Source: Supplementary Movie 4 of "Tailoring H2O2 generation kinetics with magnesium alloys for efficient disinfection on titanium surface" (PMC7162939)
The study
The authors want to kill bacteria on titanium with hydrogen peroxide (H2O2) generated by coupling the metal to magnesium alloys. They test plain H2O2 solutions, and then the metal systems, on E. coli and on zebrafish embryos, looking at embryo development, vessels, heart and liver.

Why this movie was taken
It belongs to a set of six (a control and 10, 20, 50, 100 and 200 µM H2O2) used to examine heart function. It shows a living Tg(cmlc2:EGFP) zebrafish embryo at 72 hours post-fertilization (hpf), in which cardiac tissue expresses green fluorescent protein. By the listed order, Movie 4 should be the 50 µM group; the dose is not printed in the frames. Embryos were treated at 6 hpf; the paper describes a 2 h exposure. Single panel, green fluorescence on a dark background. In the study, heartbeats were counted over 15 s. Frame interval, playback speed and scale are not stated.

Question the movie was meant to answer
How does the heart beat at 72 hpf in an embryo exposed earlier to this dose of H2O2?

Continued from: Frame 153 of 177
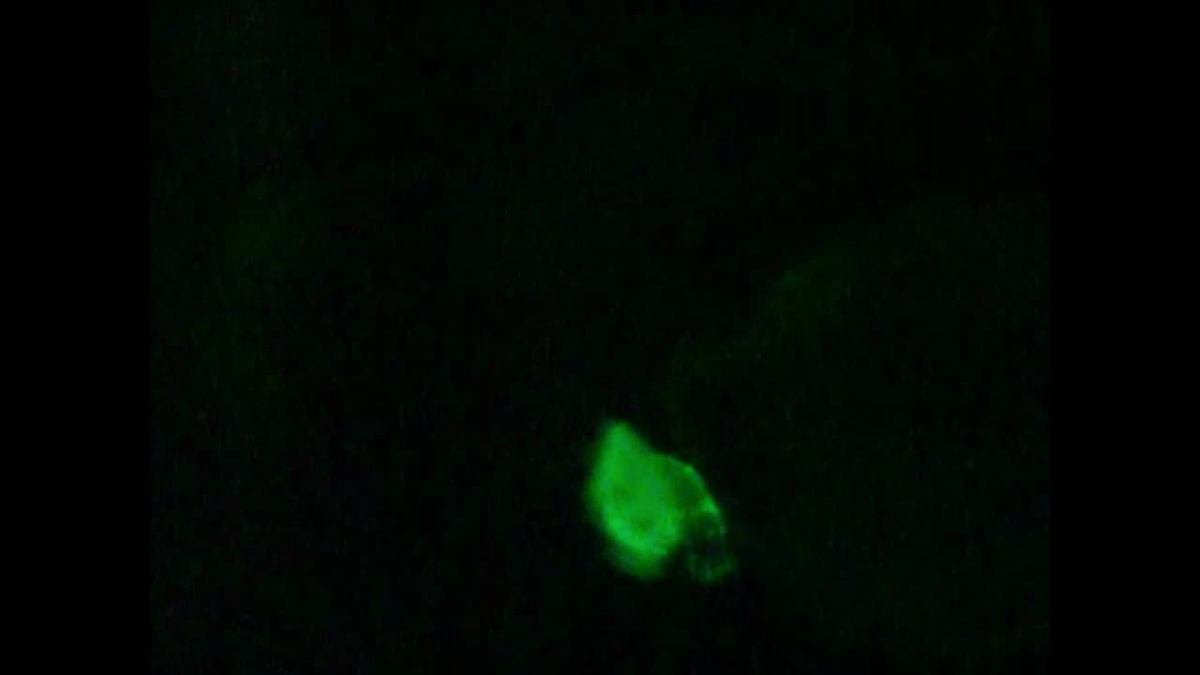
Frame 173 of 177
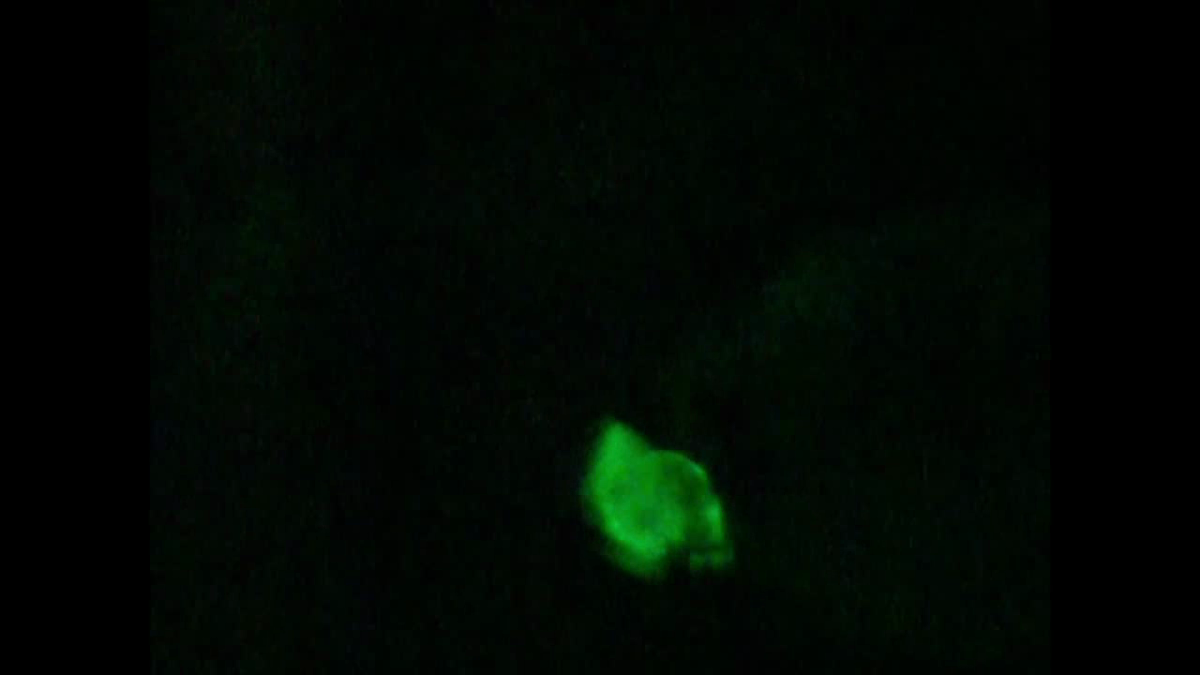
The heart appears to be starting another beat at the atrium's venous inflow, while the ventricle, still bright but very slightly broader, is perhaps beginning to relax. The yolk-side end of the atrium brightens and draws in toward the rest of the chamber, just as the main atrial wall bulges furthest. Filling should push that end outward, so its retraction favours early contraction, although movement under pigment could still contribute.

The first beat of this stretch shows the same step: the inflow end brightens and pulls in while the atrium is full, and in the next image the atrium is a compact ring beside a dim, open ventricle. The beat after it was sampled slightly later and shows the outer wall being drawn in before the ring closes. The ventricle then shortens as the atrium refills. This fits a pacemaker-led wave spreading from inflow to ventricle, as described in other zebrafish embryos [PMC3473062], though calcium and voltage are unlabelled.

The beat again spans about nine frames, with no visible block or weakening. This embryo's early exposure left coordinated beating in place; a subtle effect on rate or output would need calibrated timing and the control.

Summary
Myosin-driven shortening of EGFP-labelled cardiomyocytes pumps blood through two chambers in series, the provisionally identified atrium and ventricle. The inflow end of the atrium brightens and draws in first (frame 2). The whole atrium then contracts into a compact, bright ring as the ventricle opens (frame 3). The ventricle narrows while the atrium refills as a thin-walled bulge (frames 5 to 8).

The movie holds 88 distinct images, most shown two or three times, so each beat is seen only four or five times. Because successive beats are sampled at different phases, all the images can be ordered into one cycle of about 9.1 frames. In that cycle the ventricle opens within about a fifth of a beat and narrows over about two fifths. Narrowing starts roughly 0.3 of a beat after the main atrial wall begins to fall, and the next atrial squeeze comes about 0.7 of a beat after that. The shorter gap from atrium to ventricle supports the chamber identities and a delay at the canal, although voltage, calcium and flow are unlabelled.

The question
At 72 hpf this embryo's heart beats regularly. Each of the 19 beats contains one atrial contraction and one opening and closing of the ventricle, and images stray from a strictly periodic beat by only about 1% of a cycle. The excursions of both chambers agree within about 3% between the first and second halves, so there is no block, pause, dilation or decline within the recording. Frames 3 and 8 show the two phases; 35, 127 and 173 show them persisting. The image is frozen from frame 173 on.

Rate is answered only partly. The beat would be about 165 per minute at 25 frames per second, inside the 120 to 180 usually quoted for zebrafish [PMC8533103], but the true interval is unknown. Counted in distinct images, this embryo takes 4.5 per beat and the control movie 4.7. If both were captured at the same image rate, which is not stated, their heart rates differ by about 3%. On the same assumption the movies listed as 10, 20, 100 and 200 µM take about 4.6, 6.6, 4.7 and 5.8 images per beat, so the slower hearts do not follow dose order. With one embryo per dose, and doses inferred from movie order, these differences cannot be credited to H2O2, and ejected volume was not measured.

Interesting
First, the atrium's inflow end draws in and brightens before the main wall collapses (frames 2, 120, 137, 155 and 173), leading by roughly a tenth of a beat. It recurs at a fixed phase whenever a beat is sampled there. Pacemaker-led contraction at the venous pole is the best reading, as in other embryos [PMC3473062], but overlying pigment could contribute. High-speed calcium or voltage imaging in pigment-free embryos would test it.

Second, a dark spot inside the ring persists through the whole beat, moves toward the atrium as the atrium contracts, is darkest then, and moves back as the ventricle contracts. It is probably the atrioventricular canal seen end-on, and its return may help draw blood into the atrium. The motion is clear, the identity and mechanism less so. Light-sheet imaging with an endocardial marker and labelled blood cells would test both.

Third, small bright spots recur along the thin atrial wall (frames 1 and 35). The largest, near the inflow, brightens with each atrial contraction, so it is probably myocardium being compressed or folded. It could also be a strongly expressing myocyte. Confidence is low. Confocal stacks of a stopped heart, with membrane and nuclear markers, would separate these.

